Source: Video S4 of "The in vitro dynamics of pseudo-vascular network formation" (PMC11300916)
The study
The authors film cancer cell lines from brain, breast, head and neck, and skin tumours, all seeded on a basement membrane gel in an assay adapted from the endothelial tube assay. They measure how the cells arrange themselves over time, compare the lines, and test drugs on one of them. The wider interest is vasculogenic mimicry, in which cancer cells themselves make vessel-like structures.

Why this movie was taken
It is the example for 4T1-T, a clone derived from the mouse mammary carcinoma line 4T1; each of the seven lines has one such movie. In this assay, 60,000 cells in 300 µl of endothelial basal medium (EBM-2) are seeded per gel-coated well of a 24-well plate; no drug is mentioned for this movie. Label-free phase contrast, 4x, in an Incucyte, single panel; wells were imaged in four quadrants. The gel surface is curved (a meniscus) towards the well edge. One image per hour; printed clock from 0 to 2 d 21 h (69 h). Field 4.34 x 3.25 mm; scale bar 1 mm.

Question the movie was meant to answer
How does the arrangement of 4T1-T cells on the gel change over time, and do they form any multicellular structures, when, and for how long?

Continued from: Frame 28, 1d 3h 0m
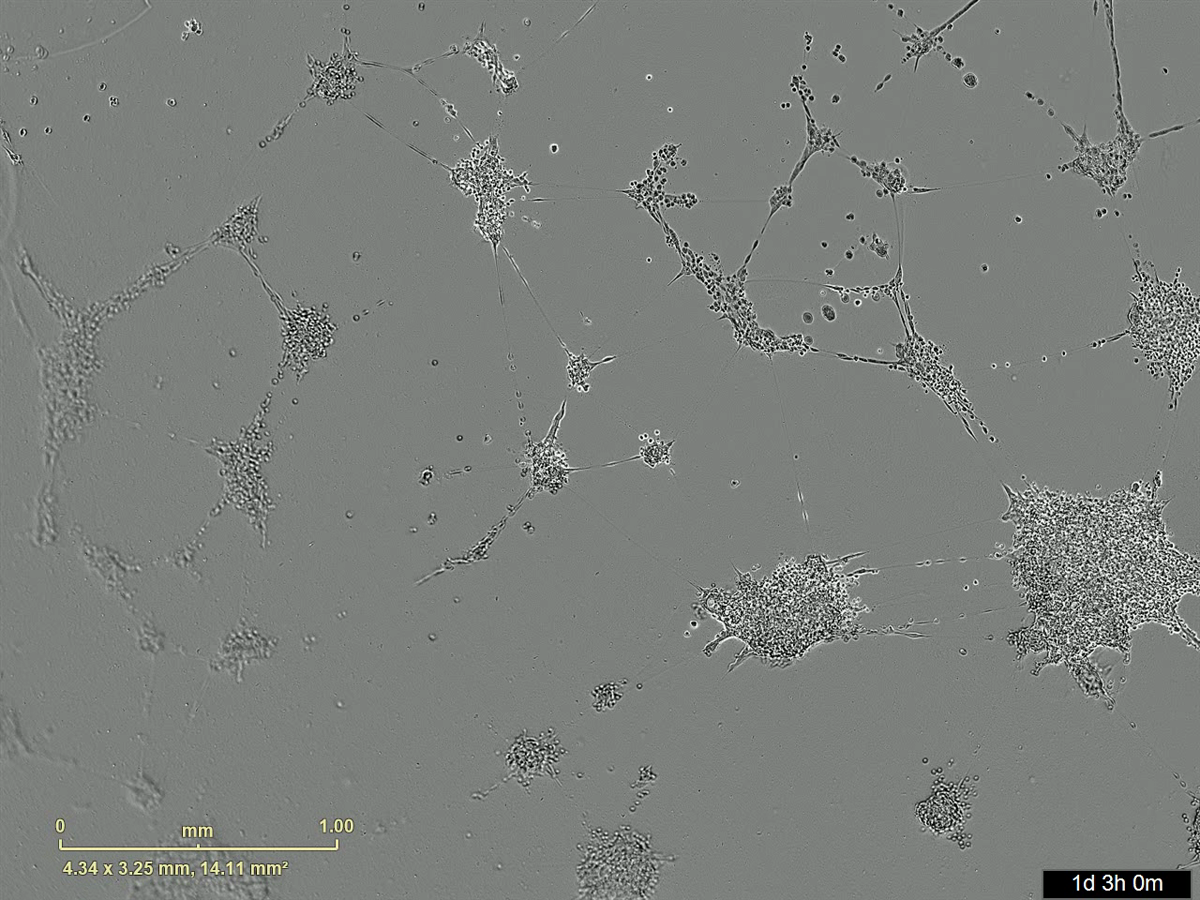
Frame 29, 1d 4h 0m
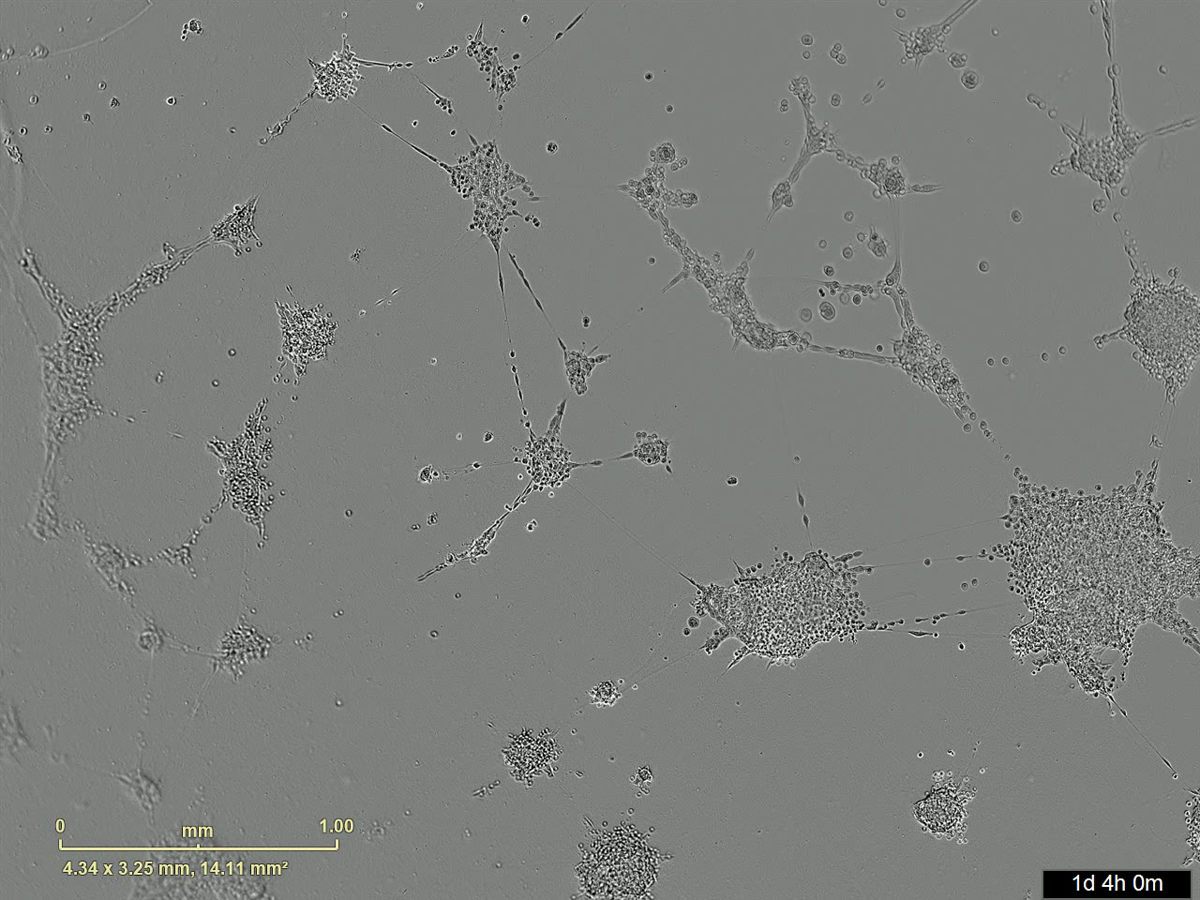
The 4T1-T network loses several established links this hour while its islands keep sending cells along lines. On the paler side, one cluster loses both its two-strand cord to the star above and its chain to the cluster below, leaving it an isolated, compact clump. Focus there is sharper, so these breaks are real. Near the upper right, a strand between a small node and the long chain parts, leaving a teardrop end facing a short spike, as expected if both sides withdraw from a link that failed under tension.

Meanwhile, spindle cells from the central mass have drawn out along the lower lines toward the main band, with gaps between them. Others now line up at the tip of the band's lower limb, pointing to the corner island, and the central mass puts out a new spike along a line to the node above. This again fits travel along strained matrix or thin processes. The rounder beads around the islands partly reflect a focus change, so they need not mean that cells detached.

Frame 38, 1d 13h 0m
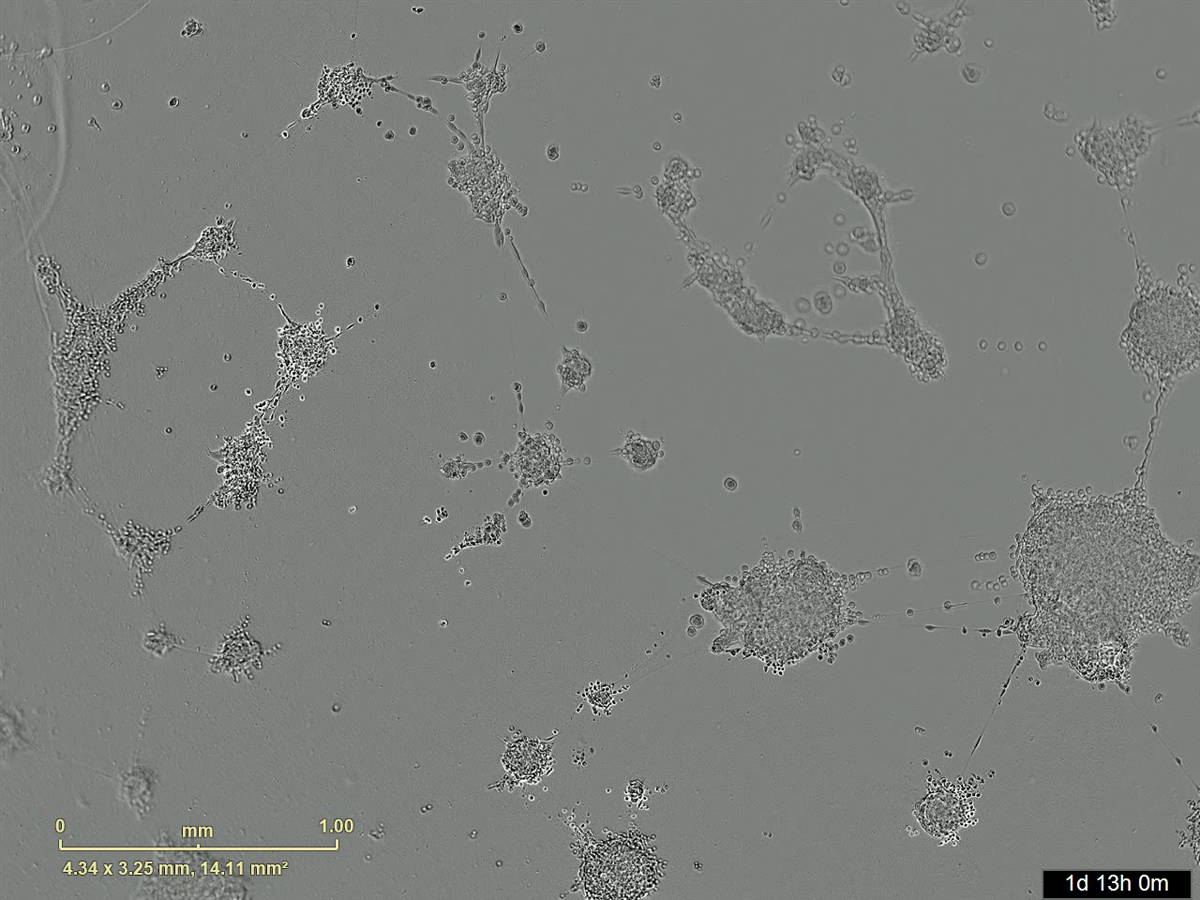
The 4T1-T cells are rebuilding a large mesh on the paler side while the central network collapses into separate clusters. The clump I called isolated at 28 h was stranded only briefly: cells refill its gap to the cluster below by about 31 h and strengthen that cord, then string out toward the star above by 37 h. With the lower cluster nearly linked too, a wide ring is close to complete, though gaps remain.

The central node, by contrast, loses its cords to the isolated star, the tall cluster and its side chain, and these groups round up. Near the upper right, cells thicken a thin line into a robust cord, joining two chains. Beyond it, one of the longest-lived links fails: the cord running to the upper edge, present since about 6 h, breaks by 32 h and its end rounds up within an hour.

The main band smooths its outline and withdraws its lower limb, yet spindle cells restore a cord to the upper mass and, by 37 h, nearly span the gap to a clump below. Cohesion and contraction probably compact the islands, while strained matrix or thin processes guide cells back between them.

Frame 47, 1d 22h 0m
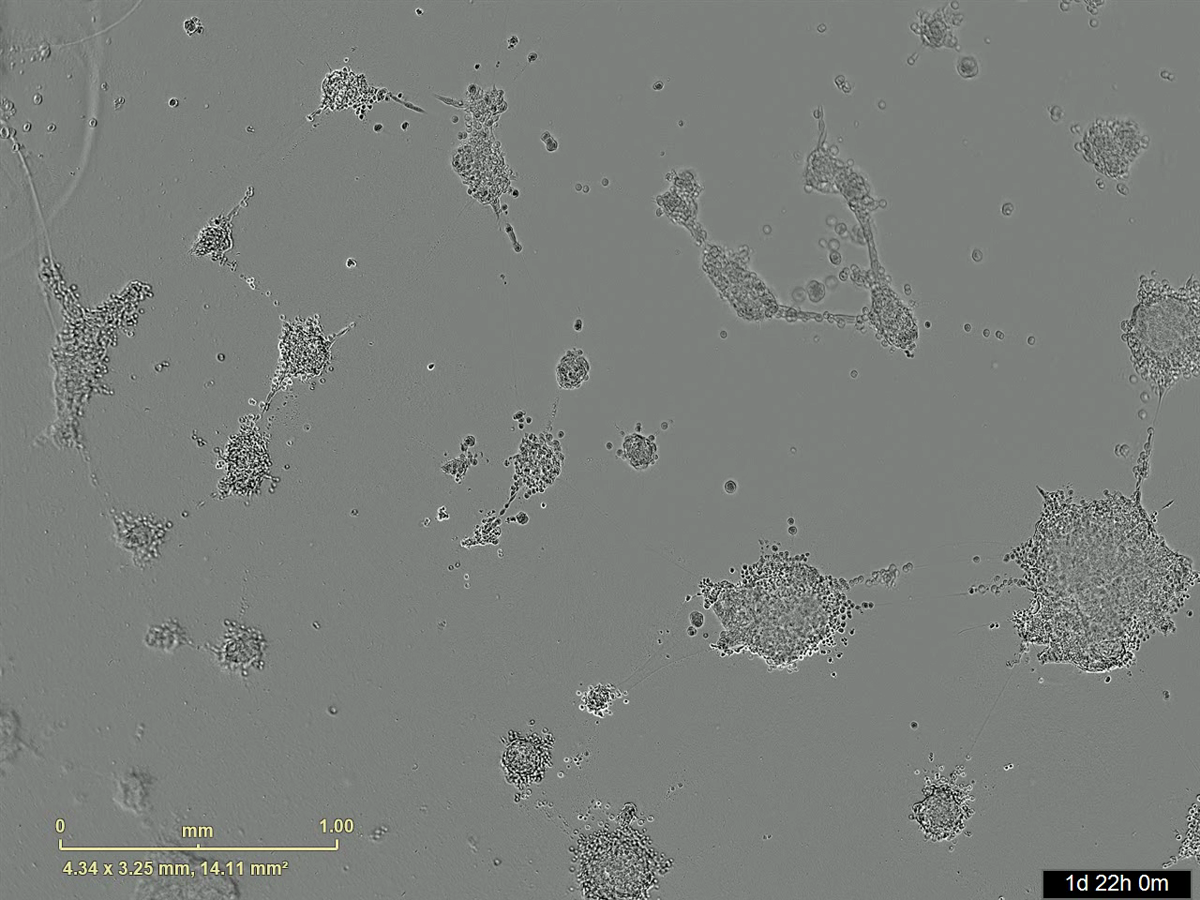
The 4T1-T cells are now losing links faster than they rebuild them, so the ring I described at 37 h fails before it closes. Its thick limb narrows beside the star above by 40 h and parts by 42 h. The large cluster's end withdraws into a blunt stump while the star becomes more compact, as expected when contraction and cohesion pull a cord apart. Only a gappy row remains beyond the star, although the cord between the two facing clusters survives, thinner.

The band's new connections fail too: spindle cells vacate the line to the clump below by 40 h, and the cord to the upper mass lasts to 44 h before its cells draw back mostly toward the band by 46 h. Faint lines outlast the cells there, favouring strained matrix over thin processes without excluding the latter.

Near the top, a star merges into the tall cluster. Some building continues, since the central node regains a cord to the clump below it, and the upper-right cord persists.

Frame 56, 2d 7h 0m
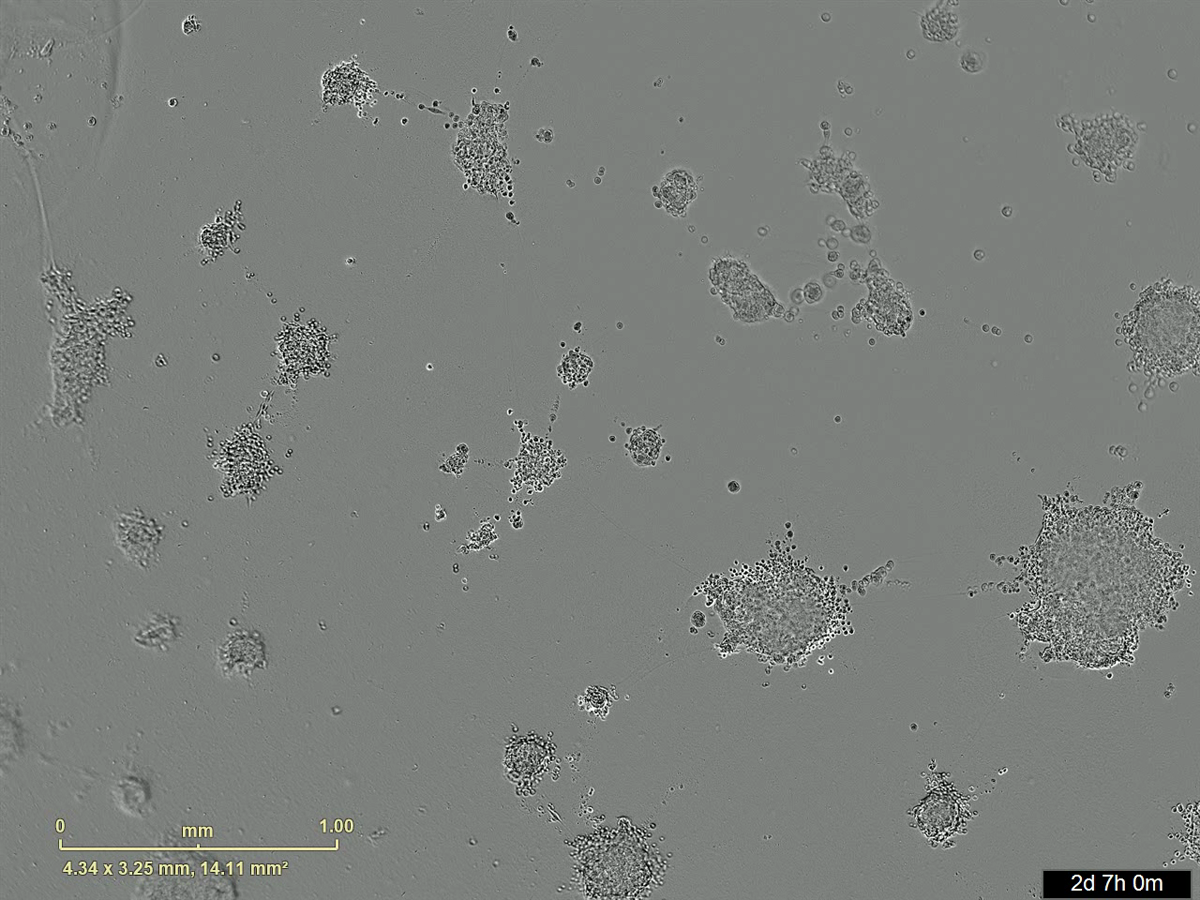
The 4T1-T population is losing its last thick cords and ending up as separate clusters, with almost no lasting repair. The upper-right cord that had persisted fails in sequence: the small end clump pulls off its neck and is rounding by 49 h, the cross-link thins and breaks by 50 to 52 h, and the remaining limb breaks into beads by 54 h. Cells there draw back into compact clumps or stay behind as round singles. The central node's regained cord to the clump below also fragments from 50 h.

The facing clusters on the paler side are the exception. Their cord looks beaded at 50 h, but a few elongated cells bridge the gap again at 52 h and still do at 55 h. Fine granules lie beside it, perhaps shed cell fragments. Another attempt at building is brief: the spikes near the top join at about 48 h, then become a row of separate cells.

The large islands keep their size but lose most of their spikes, and fewer cells are spindle-shaped. This fits weakening grip on the gel while cell-cell cohesion holds, perhaps through nutrient depletion or matrix breakdown; cell death is untested here. Several faint lines by the band have faded too, as relaxing matrix or withdrawn processes would, though focus contributes.

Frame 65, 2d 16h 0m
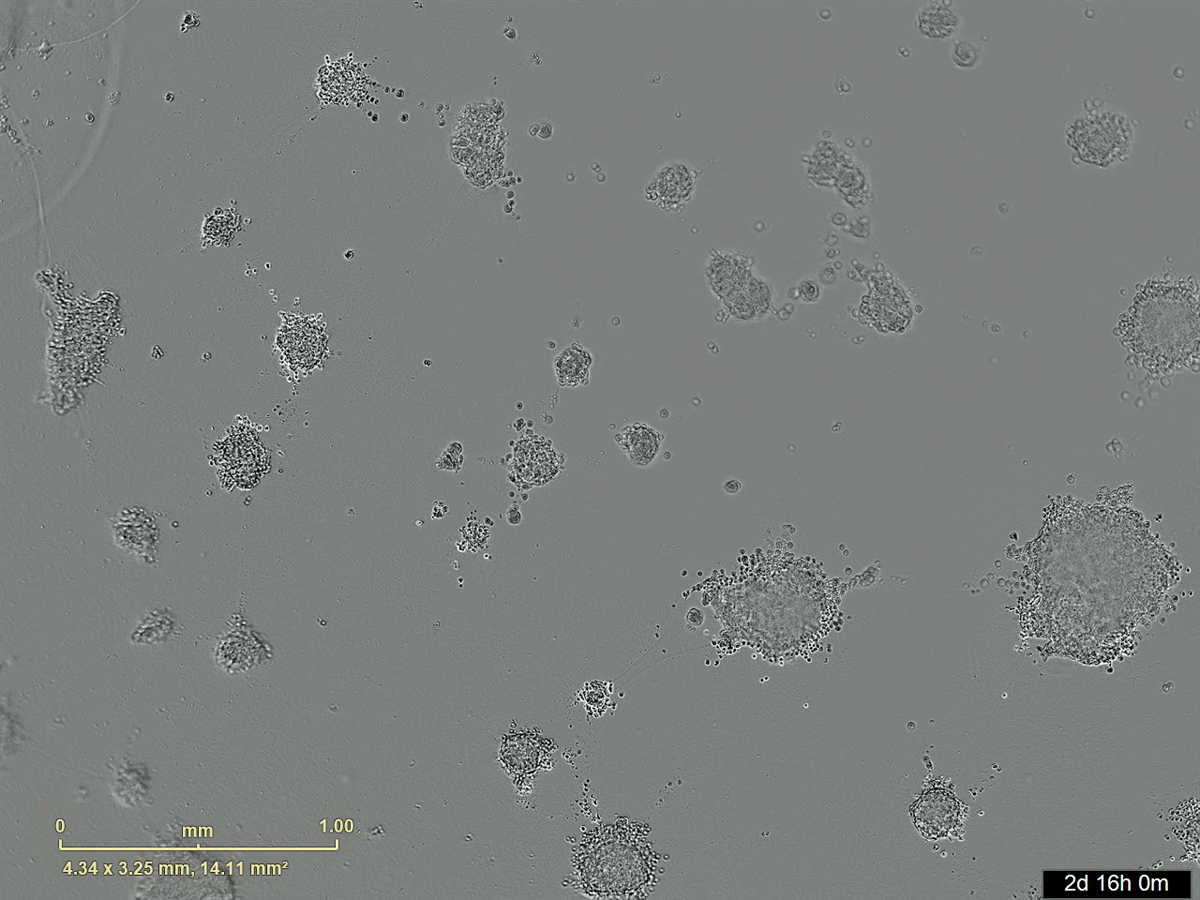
The 4T1-T clusters have nearly stopped exchanging cells and are settling into separate, rounder aggregates. The last clear bridging attempt is between the facing clusters on the paler side, where elongated cells still reach across the gap at 58 h. By 60 h that link is gone, leaving only small remnants, and the two clusters become more compact. The tall cluster draws in its upper spikes and smooths its outline, and by 64 h the row toward the star beside it has lost its spindle cells near the tall cluster.

After about 60 h change is slow. The large islands neither merge nor clearly grow, and many round singles between clusters stay in place, so migration is now low. Cohesion probably still rounds the clusters while cells pull less on the gel, though exhaustion and death cannot be separated here. A faint line between the central mass and a small star persists almost without cells, favouring lasting matrix strain over active linking.

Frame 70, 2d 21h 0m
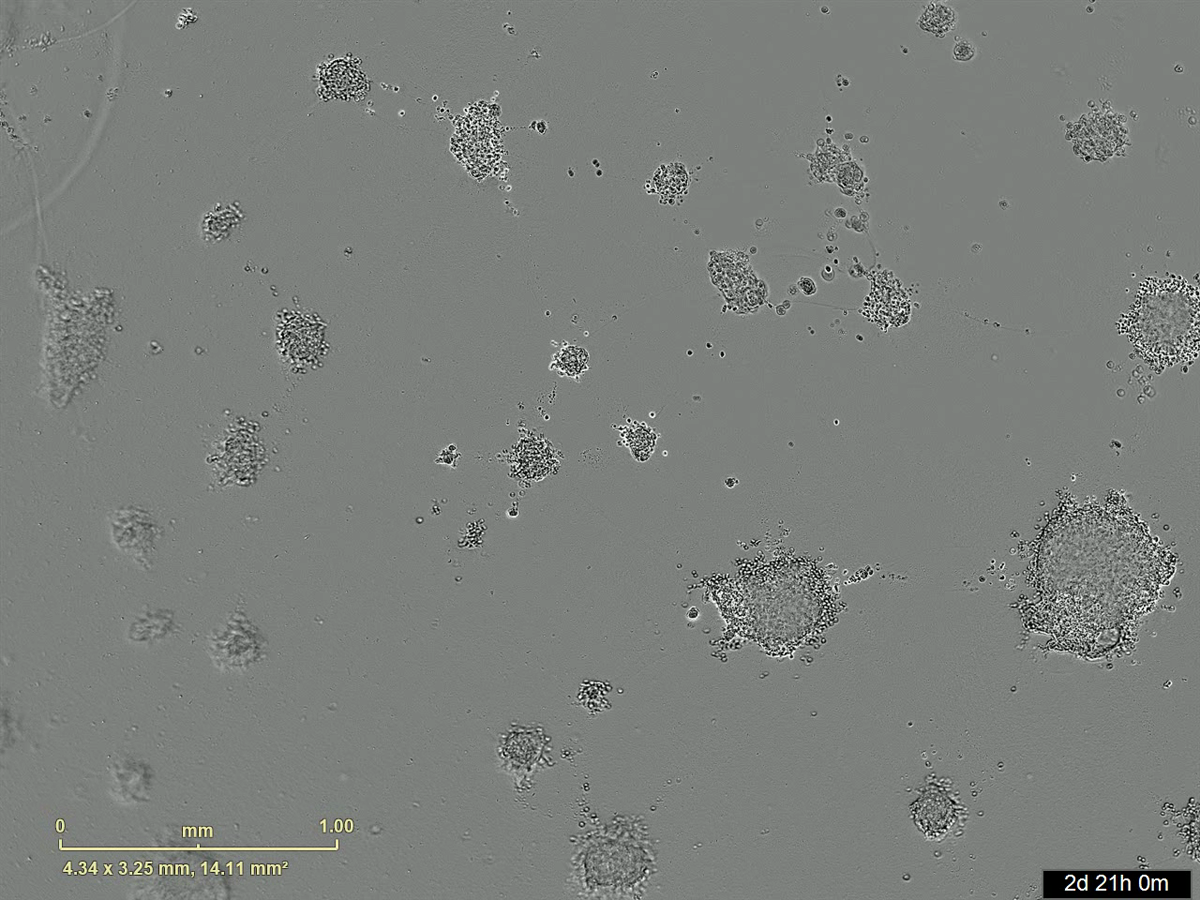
The 4T1-T clusters have essentially stopped rearranging: over these last five hours no cord forms and none of the main clusters merges or splits. The two large islands keep their positions and size, the short beaded spurs facing each other across the gap between them neither advance nor withdraw, and most round singles stay put. Apparent changes in cell texture and edge sharpness follow focus, so they say nothing about cell health. Low traction and migration with lasting cohesion would explain this, though cell death remains untested.

Fine lines still run from clusters toward the upper right, one dotted with small beads, and a faint line still shows between the large islands at times. The fading I linked to relaxing matrix at 55 h was therefore probably partly focus; residual strain or remnant processes could remain.

Overall, these cells built a network within about 3 h, coarsened and broke it into islands over the first day, and lost nearly all links by about 60 h. The network was transient; clusters are the lasting structure.

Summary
4T1-T cells grip the gel, pull on it and hold on to one another; network and cluster probably reflect the balance among these. They start as unevenly scattered round cells (0 h). By 3 h they become spindle-shaped and link into cords around open meshes, too fast for division to explain. During this time cells on both sides flow together toward the crowded band, at about 30 µm/h beside it and slower with distance, as expected if cells contract a shared gel. From 6 to 10 h small meshes merge, and stretched necks and bridges break on the crowded side, leaving compact islands by about 14 to 20 h. Sparser cells link later and stay connected longer. Until about 37 h cells trade links, travelling along faint straight lines between clusters, but most repairs are brief. From about 40 h losses outpace repair, and by 60 h nearly all cords are gone. Rounded clusters then barely change to 69 h. Contraction and cohesion probably drive the compaction, with weakening grip on the gel ending the repairs. Neither force nor adhesion was measured, and crawling into nodes could contribute.

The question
4T1-T cells form two multicellular structures in succession. Branched cords with meshes appear by 2 to 3 h and coarsen through 10 h (10 h frame). The crowded side becomes islands by about 14 to 20 h, while a sparser, constantly relinking network persists beyond 28 h (23 h and 28 h frames) and fails between about 40 and 60 h. Individual links vary: many last an hour or two, while one long cord lasts from about 6 to 31 h. Compact clusters remain to the end (69 h frame). The movie answers the question clearly for this field on arrangement and timing, but only partly on "vessel-like" structure: no lumen or flow is shown. One quadrant, with uneven seeding and changing focus, cannot establish how typical these times are. In the study's movie of the parent line 4T1, cords also form by 3 h but mostly separate clusters remain by about 17 to 21 h.

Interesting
1. Cells repeatedly occupy straight lines between islands, and some lines outlast them. These could be strained matrix that stores a path, or thin processes. I am confident of the reuse but unsure of the material. Fluorescent laminin or collagen IV plus a membrane label would distinguish them; cutting lines with a laser would test guidance.

2. The crowded region builds and breaks its network before the sparse one. Density may set the network's lifetime by raising combined pull, and the early flow toward the band fits this. My confidence is low: gel curvature varies with density here, and in A431 cells on Matrigel holes grew more slowly at higher seeding density (PMC6834294). Seed graded densities on flat gels, with and without a myosin inhibitor.

3. The main band's island covers about a fifth less area at 69 h than at 23 h (about 0.44 to 0.34 mm²), and most of that loss comes before 46 h. The central mass changes little after about 28 h. The larger island may be thickening into a three-dimensional aggregate, dividing little or losing cells. The shrinkage is fairly clear, its cause is not. Confocal depth imaging with division and death reporters would separate these, and medium renewal would test for exhaustion.

